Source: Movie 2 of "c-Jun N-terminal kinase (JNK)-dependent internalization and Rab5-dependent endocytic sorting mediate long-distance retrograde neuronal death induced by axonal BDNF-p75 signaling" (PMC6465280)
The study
The authors grow sympathetic neurons from the superior cervical ganglia of newborn rats in microfluidic chambers that keep axons and cell bodies in separate compartments. They study how the neurotrophin receptor p75 behaves in axons exposed to the neurotrophin BDNF, and which cellular machinery is involved.

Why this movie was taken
It is the BDNF-treated member of a pair; the other movie is the control without BDNF. The axon compartment received BDNF and MC192, an antibody against the extracellular part of p75, coupled to quantum dots, for about 3 to 4 h at 37 °C. Axons were then washed, given BDNF again and filmed live. The BDNF dose is given as 200 ng/mL in the methods and 150 µg/mL in the movie legend. There is one greyscale panel; bright spots report quantum-dot-labelled p75. The axons carry no label of their own, and the direction of the cell bodies is not marked. The printed clock runs from 0 to 120 s over 121 frames, about 1 s apart. No scale bar is shown.

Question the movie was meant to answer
Do p75-labelled spots in axons move when BDNF is present, and if so how many, in which direction and how steadily?

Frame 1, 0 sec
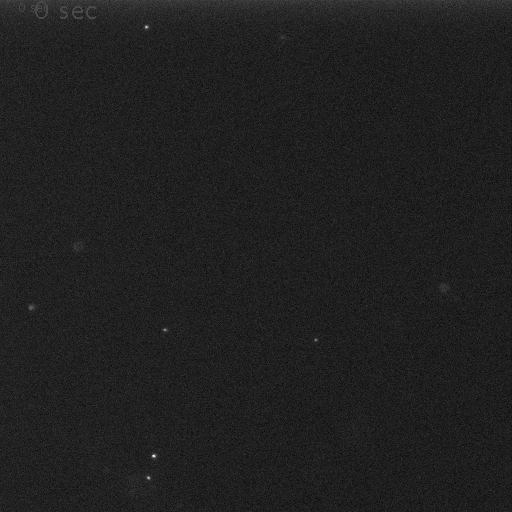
Sympathetic neurons carry p75 along their axons, where it can bind BDNF. They have usually been thought to lack working TrkB, BDNF's usual partner, although one study found TrkB immunostaining in about three quarters of neonatal rat SCG neurons [PMC5504415]. BDNF added to their axons may therefore act largely through p75, but TrkB cannot be excluded. In other work, BDNF acting through p75 opposes NGF–TrkA survival signalling and promotes death of competing sympathetic neurons [PMC6282995]. To influence the cell body, a signal starting in the axon must travel a long way. One known route is endocytosis of the receptor into an endosome, which dynein then pulls along the axon's microtubules toward the soma, while kinesins carry cargo outward. The movie asks whether p75 in BDNF-exposed axons enters that traffic.

After 3 to 4 h with BDNF and labelled antibody, p75 label is sparse: five or six compact spots and a few blurred ones that probably lie out of focus, scattered across a dark field. Each compact spot could be an endosome holding one or several tagged receptors, but brightness alone cannot count them. A spot could also be p75 still on the axon surface, or a dot stuck to the substrate, since the label does not distinguish inside from outside. The unlabelled axons cannot be traced, and one frame cannot show transport. Sustained, directed runs would favour motor-driven carriers; staying put would leave these alternatives open.

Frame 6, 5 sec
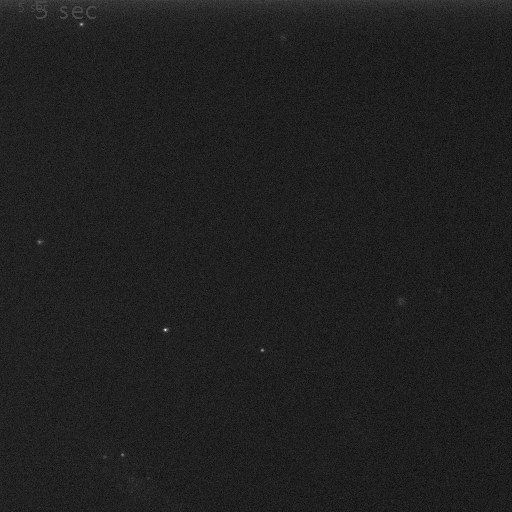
P75-labelled carriers are in directed transport, as expected for receptor taken into endosomes and pulled along microtubules by motors. At least five spots advance the same way without visible reversals, along nearly parallel, presumably axonal paths. The uppermost keeps going and speeds up slightly, while two others slow, as if their motors meet more resistance. Spots with different speeds beside immobile ones argue against fluid flow or stage drift.

What looked like one bright spot in the earlier note was two overlapping carriers: they separate and both travel the same way, one ahead of the other. This could be two vesicles sharing an axon or lying in adjacent ones; splitting of one endosome is also possible.

Axonal microtubules share one polarity, so a common direction suggests one motor type, probably dynein, though the soma side is unmarked. A few spots hold position, perhaps paused or surface-bound. Their flicker and brief disappearances fit quantum-dot blinking, so fading does not mean receptor loss.

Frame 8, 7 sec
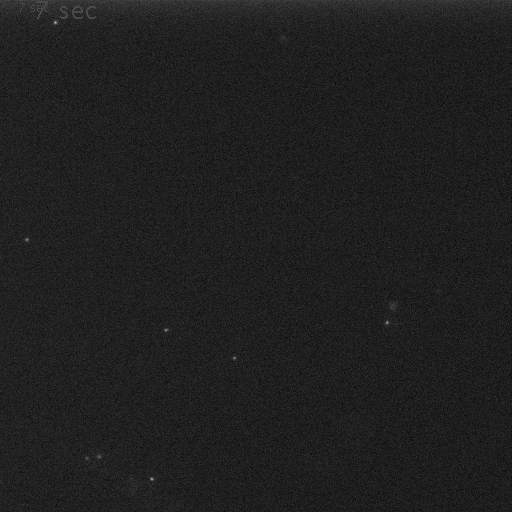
Motors keep carrying p75 the same way through BDNF-exposed axons, and each carrier sets its own pace. The uppermost and leftmost carriers cover more ground in the second of these two seconds than in the first, while the one near the centre advances evenly. In the pair noted earlier, the trailing carrier speeds up and narrows the gap, so the two are driven independently. Such second-to-second changes probably reflect varying numbers of engaged motors or local obstacles. The larger blurred signal also creeps in the common direction, so at least one deeper or shallower carrier probably joins the traffic.

Not all p75 is travelling. One bright spot stays fixed as it dims, and another appears beside the blurred carrier and then stays put, more likely a quantum dot blinking on than new receptor arriving. Near the pair, a brightening spot shifts slightly forward, then back. This could be a tethered receptor or an endosome pulled by opposing motors, though two blinking dots could mimic it.

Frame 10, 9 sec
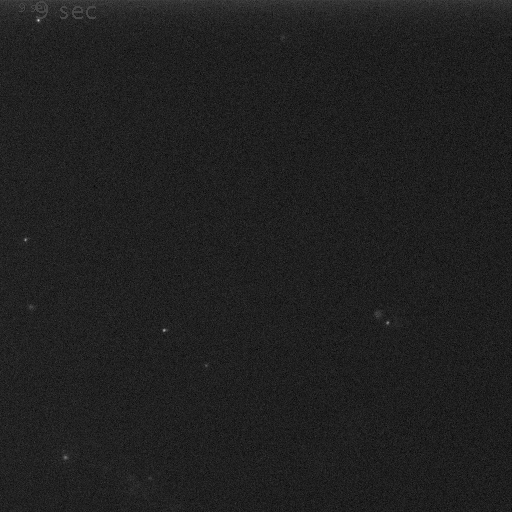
Motors continue to carry p75 in the common direction, and one carrier catches up with another on nearly the same path. The trailing member of the pair travels faster in both seconds and closes the gap, until the two appear as one brighter spot. They have probably come within the resolution limit in one axon or in adjacent axons; since they cannot be told apart while overlapping, nothing yet shows that one has passed the other. Endosome fusion is possible, but would require the spots to stay together.

The central carrier makes the longest run yet slows in the second second, while the uppermost speeds up. The blurred carrier makes a clear advance past the fixed spot beside it, then slows, which strengthens the case that it is cargo rather than drifting background.

Other p75 barely moves. The spot below the pair again shifts forward and returns while dimming, consistent with tethering, opposing motors or alternately blinking dots. A soft spot appearing near the leftmost one has no visible approach path, so it more likely blinked on or entered focus.

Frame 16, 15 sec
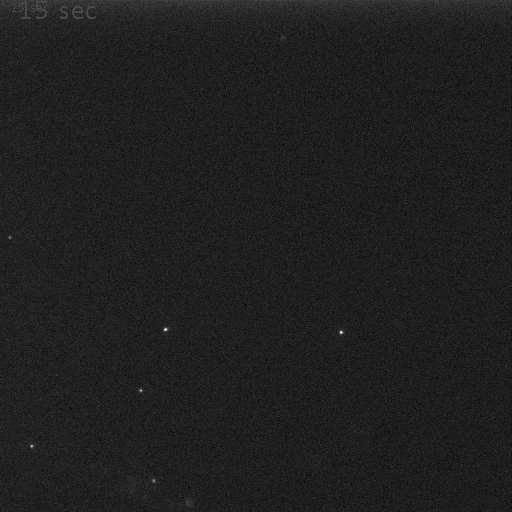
Motors still carry p75 in the common direction, but the runs now come in bursts and stalls, and one carrier may reverse. The uppermost runs out of view. The central carrier creeps until about 12 s, makes a long burst, then slows, probably as motors engage or an obstacle clears. The blurred carrier nearly stalls around 13 s, then resumes as a sharper spot, having probably come into focus.

The leftmost spot slows, shifts backward around 12–13 s, then moves forward again. Kinesin briefly winning against dynein would explain this, though a second carrier could have replaced a blinked-off first.

The merged pair resolves into two spots at 12 s, so the overlap was not lasting fusion; only one is visible afterward. A soft carrier appears at the lower edge and advances slightly. The stationary bright spot brightens without travelling, and the spot the blurred carrier passed flashes back on in place, supporting blinking of immobile label. Earlier paths were called nearly parallel; the central carrier's and pair's converge, so these axons probably are not all parallel.

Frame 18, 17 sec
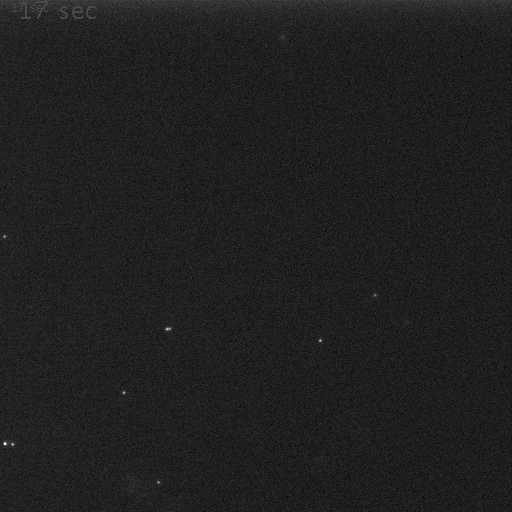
Motors keep carrying p75 in the common direction. The formerly blurred carrier, now sharp and isolated in the right half of the field, and the carrier below the fixed bright spot each cover nearly equal ground in both seconds, the steady pace expected when motors stay engaged. Nearer the exit side, label takes a long step and then slows, and a second spot emerges close behind it. Both then advance at a constant spacing, which fits two separate endosomes or one elongated carrier with two tags.

The leftmost label runs to the field edge, and a spot is then seen slightly behind it. This could be another brief reversal, but a follower replacing a departed carrier fits equally well. The lowest compact spot shifts slightly backward, possibly under opposing motors.

The fixed bright spot dims, then shows two lobes without travelling, probably neighbouring quantum dots blinking separately. Upstream of the isolated carrier, the fixed label it passed earlier flashes on at 16 s, and a different compact spot appears on another line at 17 s; the first is blinking, and the second's movement cannot yet be judged.

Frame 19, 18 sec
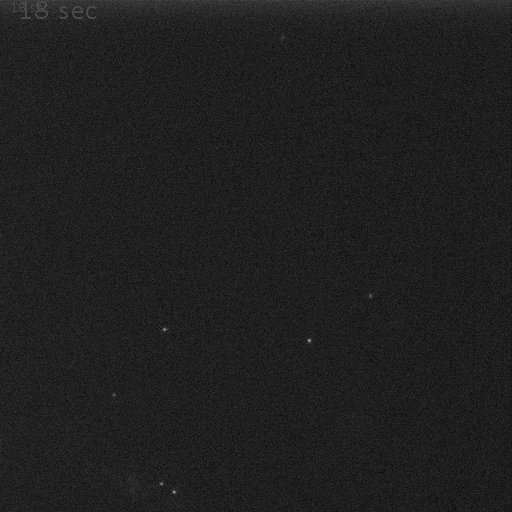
Motors keep p75 carriers moving toward the common exit side, and label is leaving the field. The isolated carrier in the right half and the one below the fixed bright spot each make another long advance. The carrier upstream of the isolated one, the compact spot that appeared a second ago, moves less than half as far, so pace still differs between carriers. The closely spaced pair and the leftmost spot, all at the edge a second ago, are gone. Exit is the likeliest reading, since they were heading out, though blinking could hide any one of them.

The lowest compact spot shifts slightly backward again. Repeated small steps the same way make slow reverse movement, perhaps kinesin-driven, a little more plausible than jitter. A sharp spot now lies just behind it, on the line the soft carrier from the lower edge was following. It is probably that carrier, faint at 16–17 s, now in focus and closing on the lowest spot.

The two-lobed bright spot dims and shifts slightly forward with its lobes still aligned. It may be a paused carrier starting to creep, although alternating dots could mimic this.

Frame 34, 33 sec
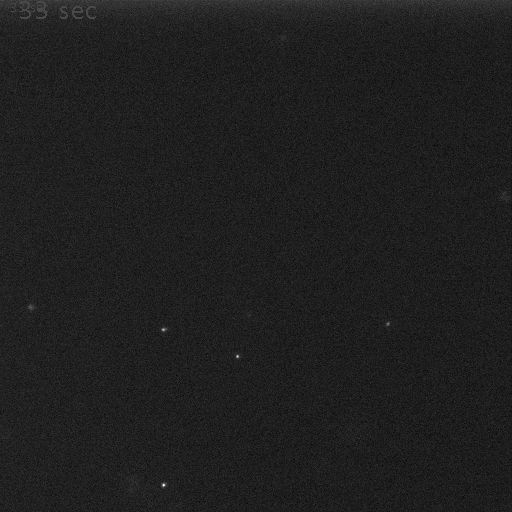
Motors keep carrying p75 in the common direction, but carriers exchange pace. The upstream carrier, the slower one at 18 s, moves fast until about 28 s and then slows as it fades and blurs, probably leaving focus. The isolated carrier ahead nearly stops at 22–24 s and covers only about 60% of its distance, so the follower has nearly drawn level on a separate path. The carrier below the fixed bright spot slows at 24–25 s where its path bends, then runs on to the exit side and is lost.

The carrier from the lower edge meets the lowest spot at 19 s, stands ahead of it at 20 s and runs on to the exit. It most likely travelled past a slower or tethered p75, though an exchange between the two while they overlapped cannot be excluded. The lowest spot ends its backward shift at about 20 s and then holds. The two-lobed spot does not keep creeping, so it again looks immobile.

The leftmost soft spot and the right-hand spot appear without visible approach and stay put, one blinking off and back on, as paused or anchored label would. Soft label also appears at the upstream edge, but its movement cannot yet be judged.

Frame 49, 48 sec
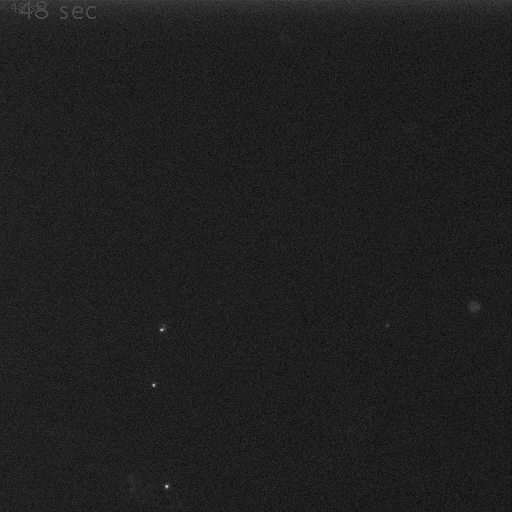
Motors carry p75 in the common direction through all of these 15 s. The isolated carrier runs forward with no visible reversal, but its pace changes: slow until about 36 s, faster to 40 s, slower to 43 s, then fastest. An engaged motor team meeting changing load or obstacles would explain this, since nearby label stays put.

New cargo keeps arriving. The soft label at the upstream edge proves mobile, advancing along an oblique path until about 45 s and then fading almost from view. A second soft carrier enters farther down that edge around 43 s, moves quickly, then slows.

The former upstream carrier creeps forward and vanishes after 36 s. A faint spot beside the two-lobed label at 44 s draws closer by 46 s and merges with it by 48 s; it may be this carrier back in focus, since it lies on the same line, but the 8 s gap makes that uncertain.

The two-lobed label, the right-hand spot and the leftmost soft spot flicker or blink in place, consistent with anchored or paused receptor. The lowest spot shifts backward too little to distinguish transport from jitter.

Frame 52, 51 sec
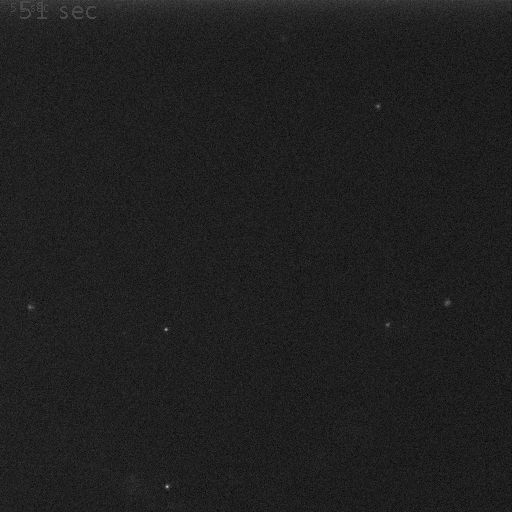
Motors keep carrying p75 in the common direction, on at least three paths. The soft carrier that entered at the upstream edge advances through all three seconds, fastest first, slowest next and then partly recovering. A second carrier, higher up, emerges from near-invisibility and advances obliquely, with its longest step last. It sharpens as it comes into focus, and is probably the oblique carrier that faded after 45 s, since it reappears on the same line where that carrier's pace would have brought it.

The faint spot beside the two-lobed label passes it and pulls away downstream, dim but traceable to 51 s. That makes it a separate moving carrier passing immobile p75, though its identity with the carrier lost after 36 s remains unproven. The two-lobed label changes which lobe dominates, so its apparent backward shift is better explained by blinking.

The isolated carrier moves forward to 49 s, then dims to a barely detectable trace, through blinking or defocus rather than visible exit. The right-hand spot flickers in place and the lowest holds still. The leftmost soft spot, dark at 48–50 s, is back in its old place at 51 s, as a blinking immobile dot would be.

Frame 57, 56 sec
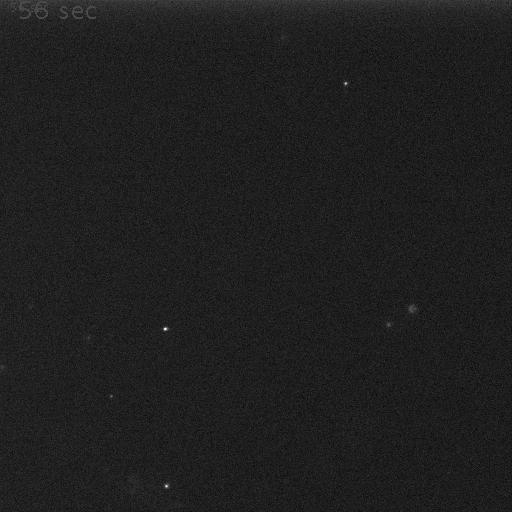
Motors keep pulling p75 in the common direction, but the moving carriers change pace independently, so each probably meets its own loads or obstacles. The upper, oblique carrier pauses at 52–53 s and dims, then restarts with its longest step at 54–55 s and becomes sharp and bright, probably as it enters focus. Resuming on the same heading suggests its motors stayed attached or quickly re-engaged.

The soft carrier that entered at the upstream edge does the opposite: it advances unevenly, slows and holds still over the last second while blurring. It stops short of the right-hand immobile spot, so a local obstacle is possible. The faint carrier downstream of the two-lobed label shortens its steps gradually and nearly stalls by 56 s.

The isolated carrier probably regains brightness at 53 s, in the lower left: the spot there lies on its line, and faint traces bridge the gap. It barely moves until 55 s, then steps forward, so it seems to have paused. A faint spot appears at the exit edge at 54 s and holds. The leftmost soft spot fades at 56 s and the two-lobed label brightens in place; neither travels, and the lowest spot stays put.

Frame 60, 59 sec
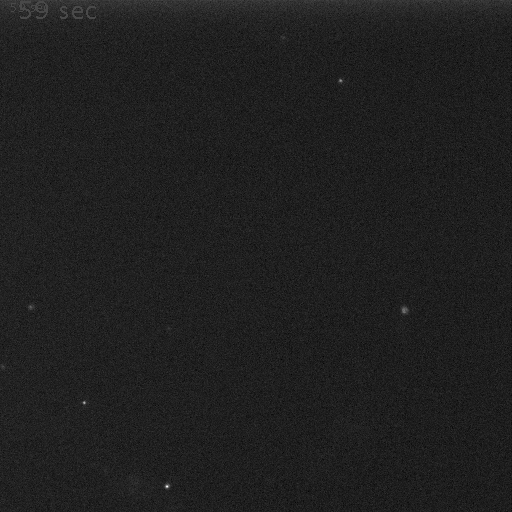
The axon's motors pull a paused p75 carrier back into a run. The lower-left spot, probably the isolated carrier, had barely moved at 53–55 s; it now takes long steps in the common direction, each a little shorter than the last. Pause-to-run switching fits motors re-engaging on an endosome already on its microtubule, so a stationary spot need not be permanently anchored receptor.

Other carriers change pace independently. The faint carrier downstream of the two-lobed label advances again until 58 s, so its near-stall was temporary; it is then lost, probably to blinking or defocus. The soft carrier at the right jumps forward by 57 s, then hovers with a small backward shift, too small to call reversal. The upper carrier creeps and dims.

The two-lobed label fades to a faint trace of its rear lobe without travelling, as expected if two separate quantum dots blink. The right-hand immobile spot disappears, while the leftmost soft spot returns and brightens in place; neither change shows transport.

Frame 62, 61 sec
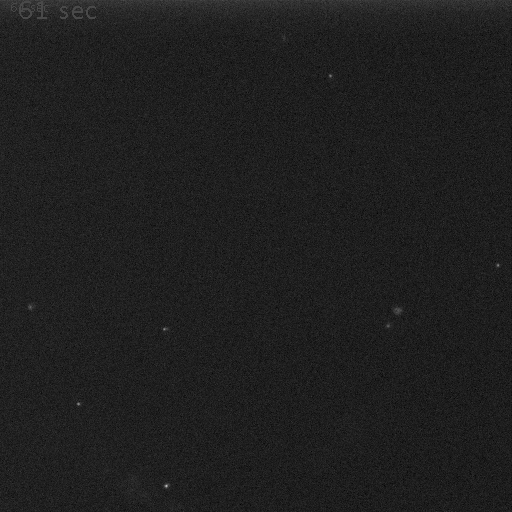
Motors keep moving p75 in the common direction, but at this moment each carrier is in a different phase of its run. The upper carrier, which had been creeping, takes two nearly equal forward steps, as if its motors have re-engaged. The lower-left carrier makes one more long step, then stops by 60–61 s. This stretch of its run was therefore brief, perhaps ended by motor release or a local obstacle. The soft carrier at the right leaves its hover and advances in both seconds; it dims sharply at 60 s and recovers, so the fading is not cargo loss.

A spot reappears just ahead of and below that carrier and stays put, probably the right-hand immobile label blinking back on. The front lobe of the two-lobed label also returns, with both lobes visible at 61 s, supporting two blinking dots. The faint label at the exit edge, present from 54 to 59 s, is not visible at 60–61 s, through exit or blinking. A sharp spot appears near the upstream edge at 61 s, possibly new cargo, but its movement cannot yet be judged.

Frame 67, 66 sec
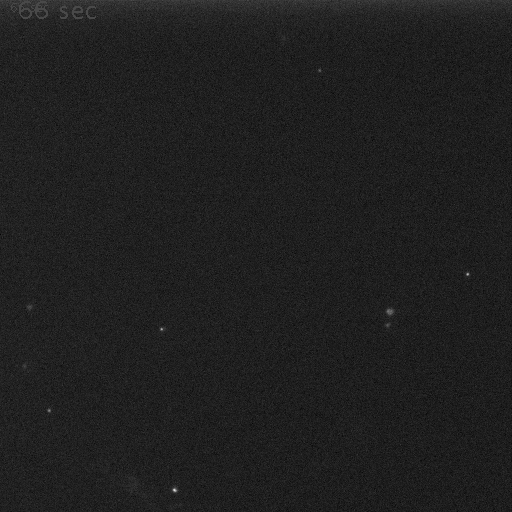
Two p75 carriers now travel backward while others keep the common direction, so traffic in these axons is not purely one-way. The lowest spot takes three successive backward steps to 64 s, jumps part of the way forward by 65 s, then moves backward again. Opposing kinesin and dynein on one endosome would explain this, and simple tethering now looks unlikely. A faint soft spot reappears inside the exit edge at 62 s, level with the label that sat at the edge until 59 s, so it is probably the same one carried inward. It creeps backward until 65 s, probably kinesin-driven, before holding still.

Among forward movers, the sharp spot near the upstream edge proves to be new cargo, running without reversal, slower after 63 s and fastest at the end. The lower-left carrier restarts, slows, then makes a long burst at 64–65 s, so its stop was a pause. The upper carrier pauses, steps once, then nearly stalls. The soft carrier slows as it draws level with the right-hand immobile label, perhaps at an obstacle. The two-lobed and leftmost labels only flicker in place.

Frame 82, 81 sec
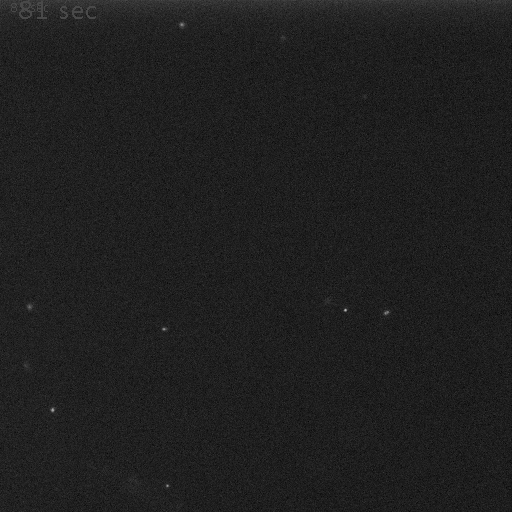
Motors keep most travelling p75 on the common heading, and new cargo enters on two more occasions. The upper carrier leaves its near-stall, passes stationary label around 71 s, is fastest at about 74–76 s and then slows. The sharp carrier that entered at 61 s speeds up after 68 s, passes the parked soft carrier around 76 s and continues, blurring as it probably leaves focus. Another sharp carrier enters lower on the upstream edge at 67 s and runs obliquely toward the parked carrier, dimming after 70 s. The sharp spot seen well ahead at 81 s is probably this one, beyond the parked label. Parked p75 therefore does not block nearby traffic, which weakens the obstacle idea unless the paths lie in different axons.

The soft carrier itself barely advances and sharpens into a double spot. Its lower neighbour is missing at 81 s, probably through blinking. Faint label enters at about 71 s and follows the upper carrier's path to 81 s, so more than one endosome uses that route.

The spot nearest the lower edge shuttles back and forth along one oblique line. Its several positions favour opposing motors over two alternating dots. The two-lobed label dims and recovers without travelling.

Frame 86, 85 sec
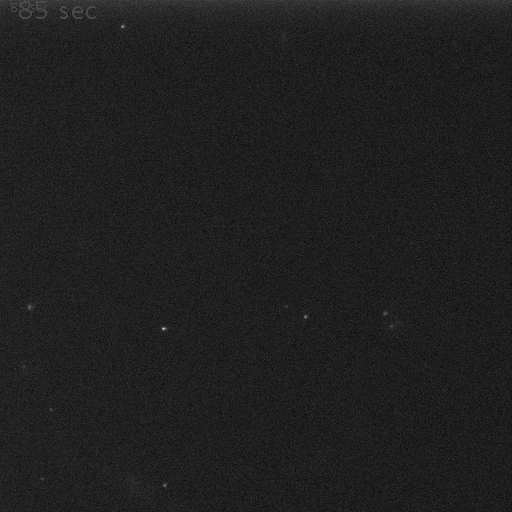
Motors drive three p75 carriers on the common heading without visible reversal, while most other label stays put. The upper carrier takes a short step to 82 s, then three nearly equal steps about twice as long, as if its motors, once fully engaged, run at a steady pace.

The sharp spot that appeared at 81 s is also a carrier: its pace roughly doubles after 82 s, then eases slightly. Its soft companion on a neighbouring path, the carrier that entered at 61 s, covers almost the same distance but stutters around 84 s, so each is driven independently.

The parked carrier's lower neighbour returns in its old place from 82 s, so it blinked at 81 s rather than departing as the sharp spot. The shuttling spot near the lower edge now barely moves, perhaps with its opposing motors balanced or disengaged. The lower-left label dims in place. The faint follower on the upper carrier's path is invisible at 82–83 s, then probably the dim spot farther along the same line at 84–85 s, so transport there is likely to continue.

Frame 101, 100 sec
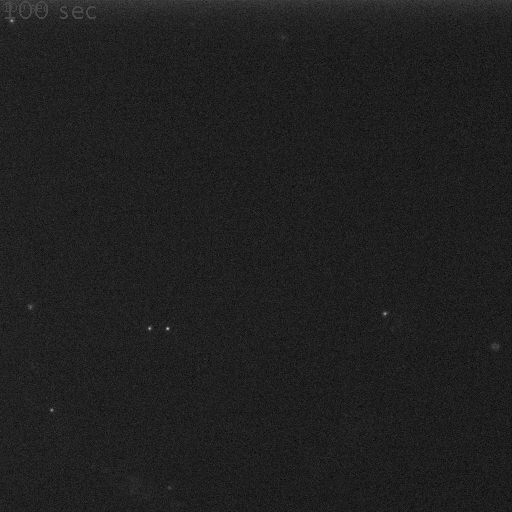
Motors keep p75 carriers on the common heading, with pauses that do not end their runs. The upper carrier slows, almost stalls from 93 to 98 s, then makes long steps to the edge, so its steady pace at 85 s did not last. Of the two neighbouring carriers, the follower slows around 90 s, resumes a fairly even run, and fades from view by 100 s. The leader brightens, holds still and fades at 92–94 s, then runs at an even pace over the two-lobed label at 98–99 s and stands ahead of it at 100 s. The brighter spot stays near its old place, and the even steps before and after the overlap favour moving cargo passing parked p75 over an exchange between the two.

The shuttling spot steps backward by 90 s, then partly returns, as opposing motors would produce. A blurred carrier enters at the upstream edge at 98 s and advances, so new cargo still arrives. The right-hand parked carrier and the leftmost label hold position.

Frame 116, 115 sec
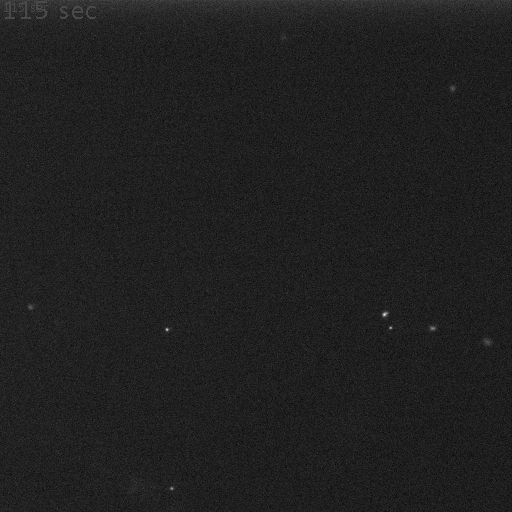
Motors keep p75 on the common heading, and parked cargo can still be recruited into a run. The lower-left carrier, which had not moved since about 66 s, starts after 105 s and runs out of the field after 110 s without reversing. This repeats the earlier pause-to-run switch after a much longer wait, as if dynein re-engages on a waiting endosome.

The carrier ahead of the two-lobed label moves off evenly until 106 s, is dark for some seconds, and probably reappears farther along the same line at 111–112 s. Its follower, apparently lost at 100 s, returns faintly at 101 s, goes past the same label on a neighbouring path, is fastest around 108–110 s, and fades to a trace by 115 s. The bright label stays put throughout.

New cargo keeps arriving: one carrier enters high on the upstream edge by 110 s and runs fast but in uneven steps, while the blurred one advances in bursts, then nearly stalls. Another soft spot appears behind it at 114 s and has moved forward by 115 s.

The shuttling spot moves forward by 105 s and back by 115 s, consistent with opposing motors. The right-hand parked carrier stays put while its lower neighbour blinks.

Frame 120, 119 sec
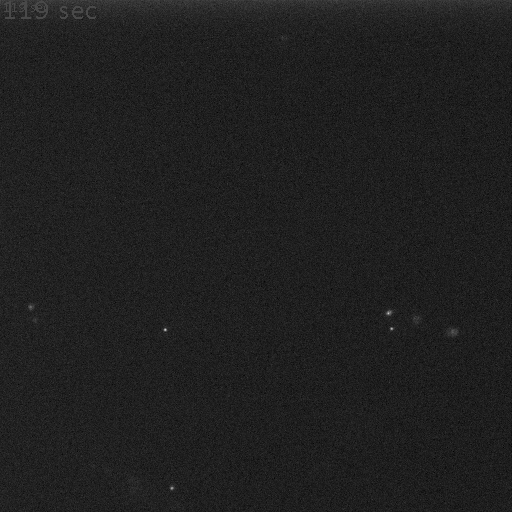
Motors pull two p75 carriers along the common heading at the upstream side, so directed transport continues to the end of the movie. The blurred carrier that had nearly stalled advances again in every second, making that stall a pause. The soft spot behind it keeps running as new cargo: it covers about twice the distance and closes the gap. Both take their shortest step at 117–118 s and then their longest. A shared obstacle could explain this, but so could uneven frame timing. Both blur at 119 s, probably leaving focus.

A faint spot passes below the leftmost label between 118 and 119 s. It lies on the line of the carrier that went past the two-lobed label and faded at about 115 s, with a dim trace between, so it is probably that carrier continuing toward the exit beside parked p75. The fast upper carrier vanishes after 115 s far from the exit side, so blinking or defocus is likelier than departure.

The right-hand parked carrier shifts slightly backward while dimming, too little to separate transport from unequal lobe blinking. The shuttling spot blinks off at 116 s and returns in place, so its motors produce no net movement here.

